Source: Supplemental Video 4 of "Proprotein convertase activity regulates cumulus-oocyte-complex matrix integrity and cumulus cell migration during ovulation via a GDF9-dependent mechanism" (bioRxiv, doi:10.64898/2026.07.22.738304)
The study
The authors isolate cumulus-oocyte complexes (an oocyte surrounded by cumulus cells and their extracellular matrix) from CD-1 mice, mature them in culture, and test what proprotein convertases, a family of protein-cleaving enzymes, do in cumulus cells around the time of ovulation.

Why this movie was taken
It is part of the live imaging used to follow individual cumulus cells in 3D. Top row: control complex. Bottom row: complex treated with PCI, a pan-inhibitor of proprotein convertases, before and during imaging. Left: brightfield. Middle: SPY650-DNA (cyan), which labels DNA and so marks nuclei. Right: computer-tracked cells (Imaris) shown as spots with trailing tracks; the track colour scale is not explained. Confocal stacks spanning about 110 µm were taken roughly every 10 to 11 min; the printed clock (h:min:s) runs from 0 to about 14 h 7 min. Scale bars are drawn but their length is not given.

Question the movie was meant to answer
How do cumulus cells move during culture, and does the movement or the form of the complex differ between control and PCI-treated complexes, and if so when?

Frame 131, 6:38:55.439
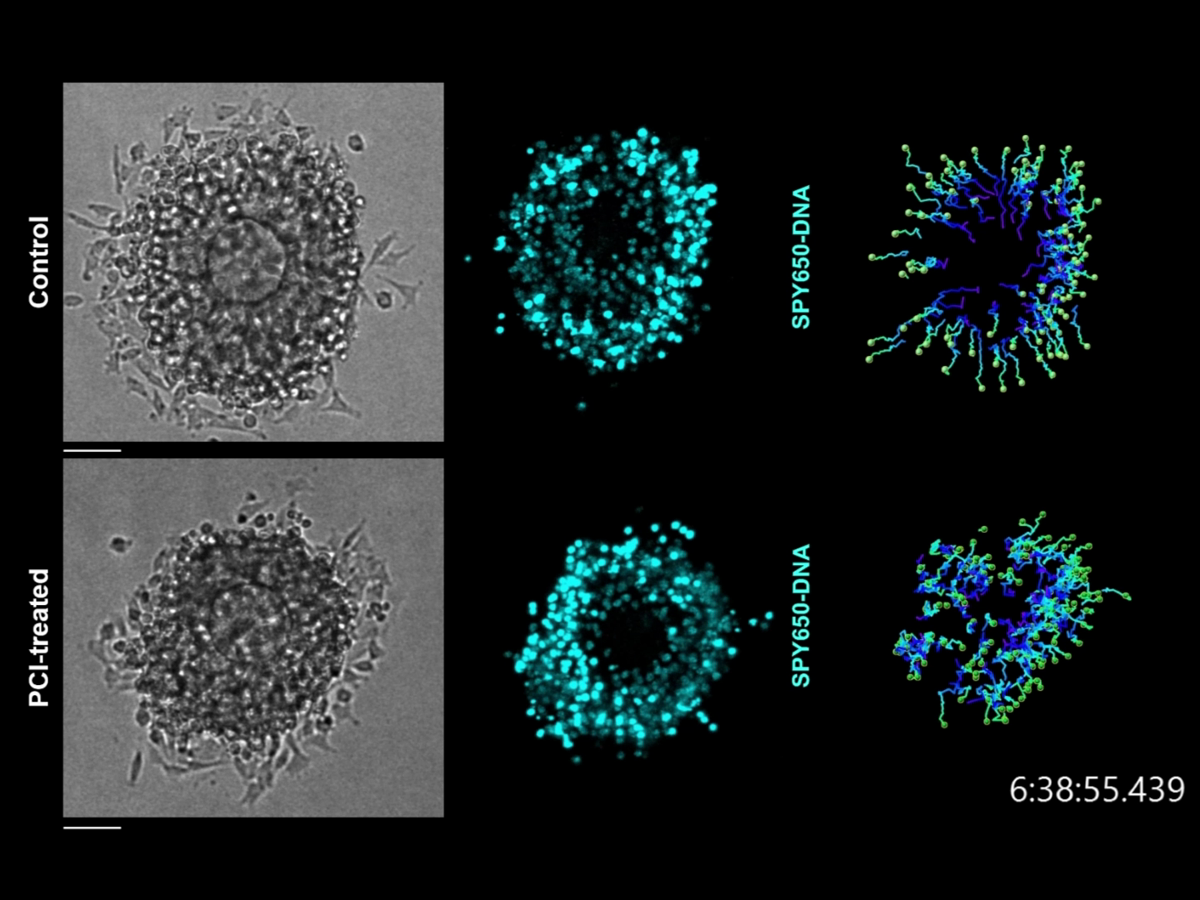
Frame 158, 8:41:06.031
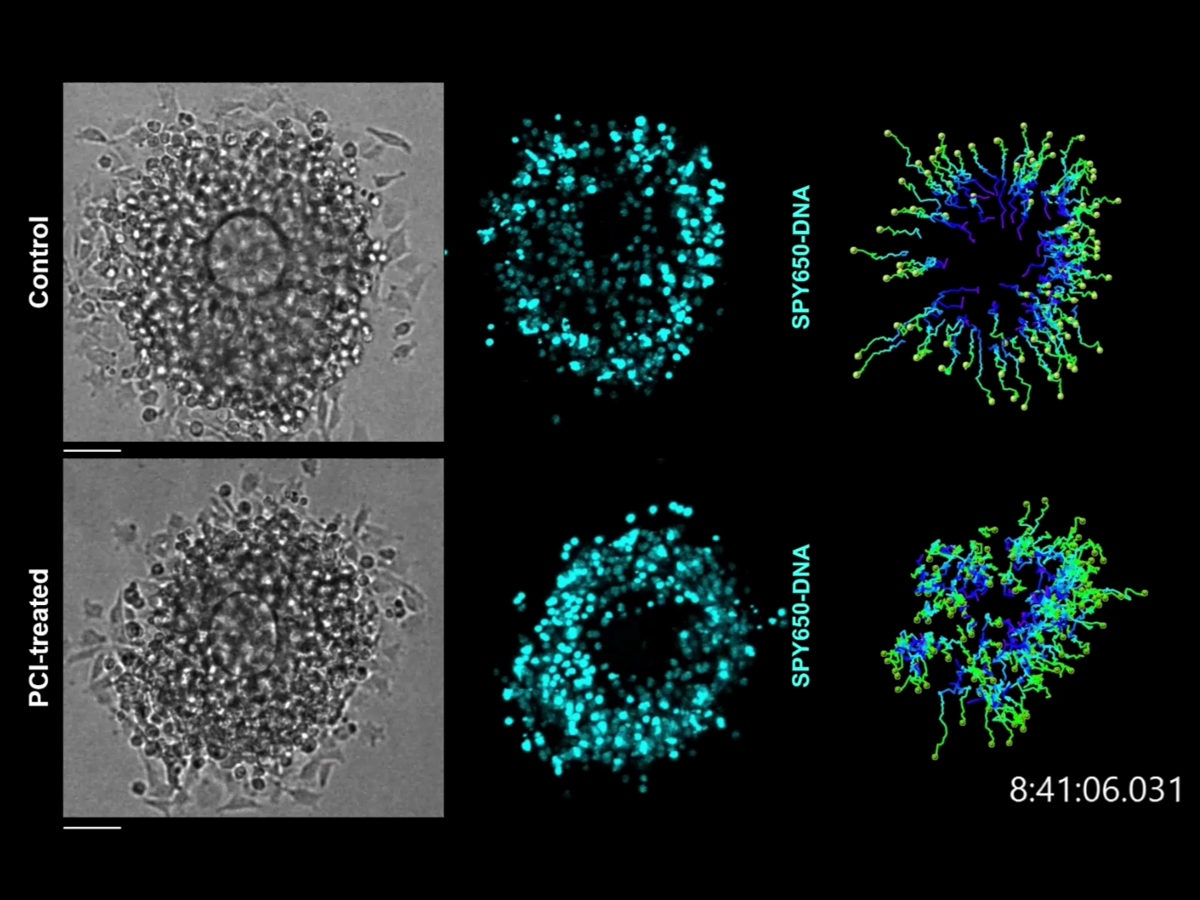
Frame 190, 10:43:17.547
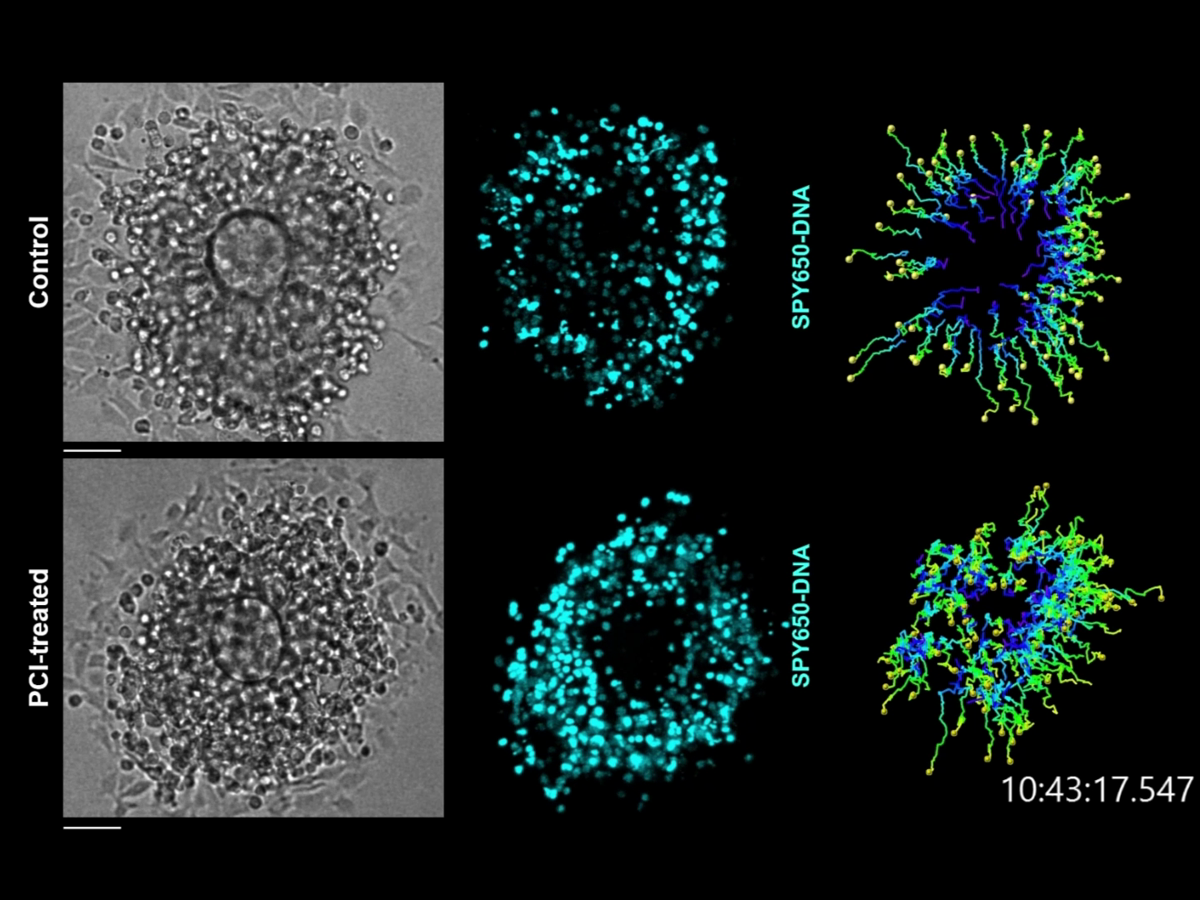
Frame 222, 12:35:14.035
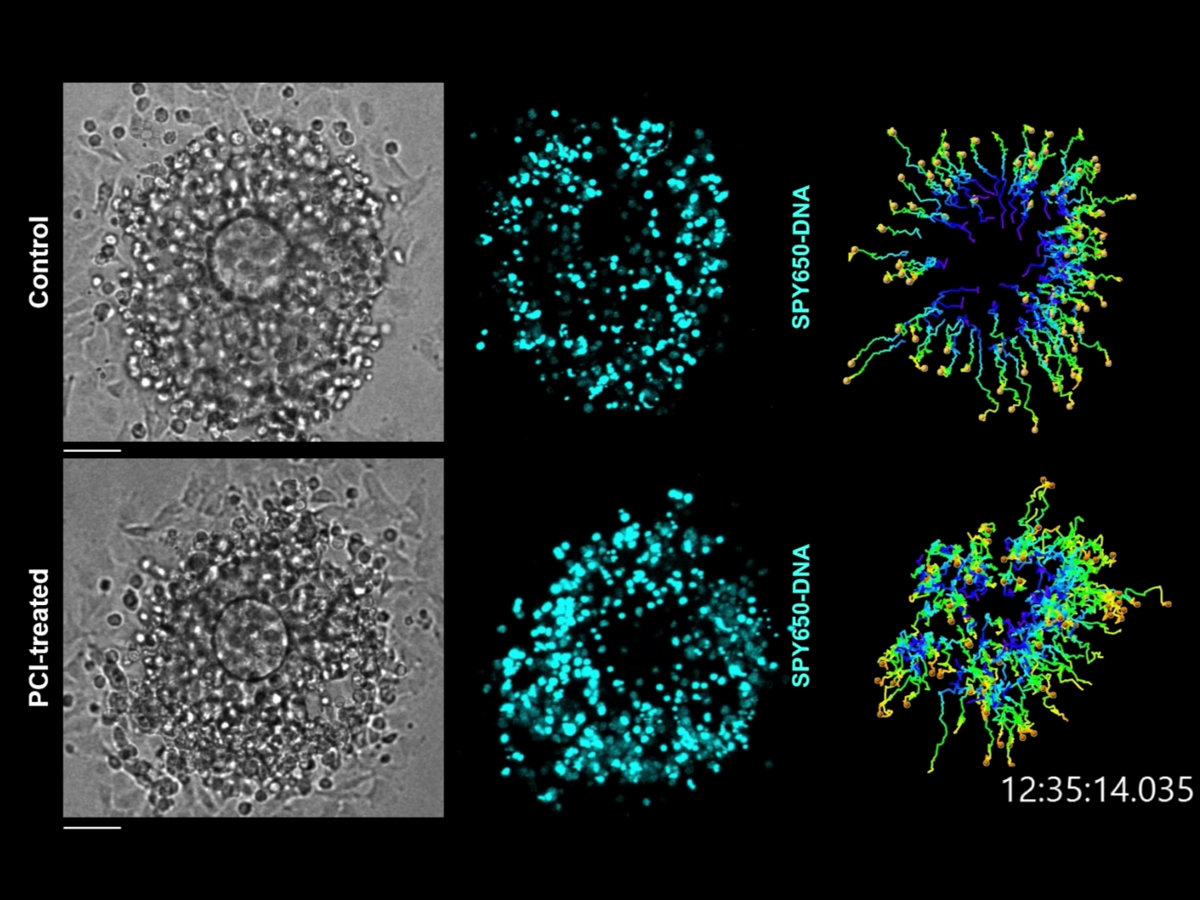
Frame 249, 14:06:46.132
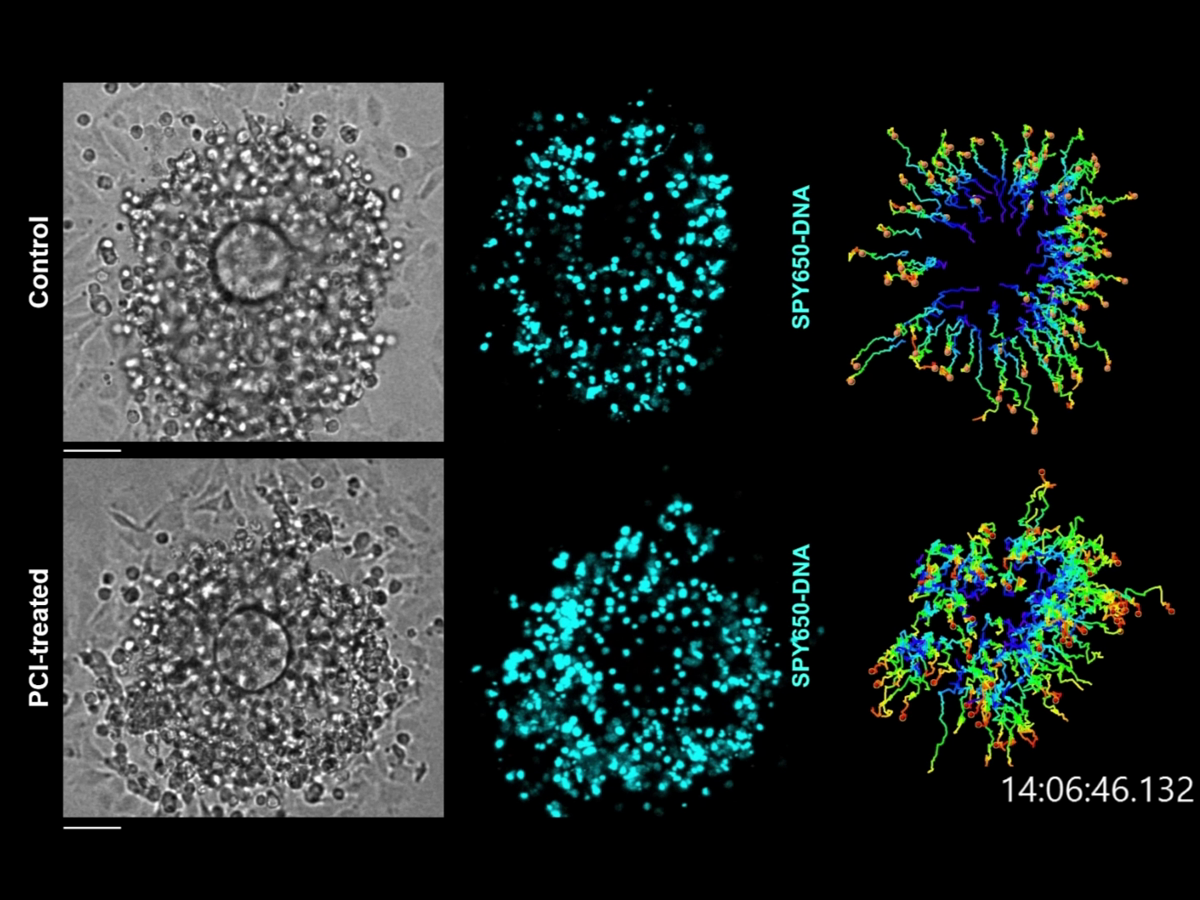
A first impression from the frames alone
The PCI-treated coat opens gaps and splits late while the oocyte-bearing mass shifts away. Seen: gaps open among rounded cells from about 10 h 23 min, a cleft grows near the upper pole, a clump is drawn away on a strand, and the main mass shifts away from it while the control holds a coherent coat. Known: cumulus matrix cohesion depends on crosslinking of hyaluronan. Inference: late breakup after near-normal expansion suggests that swelling and cohesion can be uncoupled; weak crosslinking, changed cell-cell adhesion, cell death or traction from adherent cells could each do this.

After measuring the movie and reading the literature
Inhibitor-treated egg coat tears late in culture
In the one inhibitor-treated complex filmed, the cell coat around the mouse egg opens gaps after about 11 hours and tears beside a lagging clump of cells as the egg-bearing mass shifts slightly; this is a local view of the late loss of coat integrity that the paper itself reports.

First, the limits. This is one inhibitor-treated complex and one control. Matrix, viability, adhesion and force were not recorded, so the cause of the tear is inferred.

The cumulus coat swells as its cells lay down hyaluronan, and crosslinking proteins then hold it together. In 1 of 1 treated complex a lower-left gap is visible from about 10.7-11.2 h, and a separate upper-right cleft from about 12.1-12.4 h to the end at 14.1 h. A group of nuclei stands apart there. The control coat stays coherent by eye. Measured gap area supports this poorly: two methods failed, and a third exceeds the control in only 2 of 30 frames under a strict limit and not under a looser one.

The mass shift is better supported. Over the last 1.7 h, 182 of 234 tracked points in the treated complex returned correctly and moved down by a median of 10 px; 197 of 232 control points moved 1 px. The treated top rim moved up 3.5 px, which argues against drift. The shift is about a quarter of the fitted oocyte ring radius. The clump lags the mass, but its tracks are poor and vary with window size, so being drawn away is not shown.

Late loss of coat integrity repeats. In microwells, at least half of the free area was lost in 13 of 20 measurable inhibitor wells, 1 of 12 control wells and 0 of 4 wells with inhibitor plus GDF9. Seven inhibitor wells did not meet the test. No microwell movie showed this cleft, so its form is a single case.

Weak late matrix is the best explanation. The paper finds less HAS2, PTX3 and TSG-6, more Cemip and large hyaluronan gaps, although total hyaluronan at 12 h was similar. Attachment to glass may shape the tear: the authors measured more adhesion to fibronectin and ascribed it to cells freed from weak matrix. Against this, ITGA5 falls, and the control has spread cells without splitting. Death is less likely, but the viability data have n=2 and my DNA test was insensitive.

The source paper already reports normal early expansion, detachment from 12 h, matrix gaps and GDF9 rescue. Figure 6B prints what appears to be this complex at 14 h. Ptx3-null complexes also disperse. Only the shape of one tear is left as new, so interest is low. A useful test would compare many complexes on adhesive and non-adhesive surfaces with hyaluronan and viability stains.

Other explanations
1. Cell death as main cause, about 10%. For: granular or blebbed groups at the right flank and in the clump. Against: small DNA-object fraction 0.12-0.26 PCI, 0.17-0.27 control, but saturated display and no positive control, so weak; paper live fraction 85% against 93%, p=0.60, n=2, which does not exclude a small effect.
2. Changed adhesion or migration, about 40%, not exclusive. For: SDC4, SEMA7A and IGFBP5 up, ITGA5 down, larger displacement, higher adhesion index. Against: cannot be separated from weak matrix here; the authors themselves attribute the index to loss of matrix.
3. Pre-existing lobe or handling damage, about 10%. For: DMSO well 7 in Video 5 is split from the start. Against: this coat is continuous at frames 131-185.
4. Drift, focus or projection as main cause, about 10%. For: mound flattening and focus change. Against: opposed motion and the separate DNA group.

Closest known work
Nearest: the source preprint (PMC13419792; opened by DOI), same drug, cells, timing and loss of cohesion, and even the freed-cell adhesion idea; only the shape of this one tear is left as new. PMC3507621 (opened passages): Ptx3-null mouse complexes release hyaluronan and disperse cumulus cells when assessed at 16 h, restored by suitable PTX3 oligomers; different cause, no live tear in the passages read. PMC10652338 (opened passages): aged mouse complexes have reduced matrix integrity, larger open spaces and lower Ptx3 and Tnfaip6; different cause and impaired expansion. Abstracts only, not opened: PMC4215230 and PMC4661386 (PTX3 and TSG-6 crosslinking), PMC12306970 (N-cadherin).

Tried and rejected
Two coat segmentations picked up rim gaps in both conditions. Looser ring limit: control as high as PCI. Small DNA objects: no PCI excess, insensitive. Early PCI oocyte fits (frames 104-193) jump and were not used. My earlier statement that the clump is stationary and its stem rises 9 px was withdrawn after window-size tests gave poor, variable matches. The free-area test misses some PCI wells whose cells have visibly spread (for example Video 1 well 3), so 13 of 20 may be low; wells with little free area were excluded.

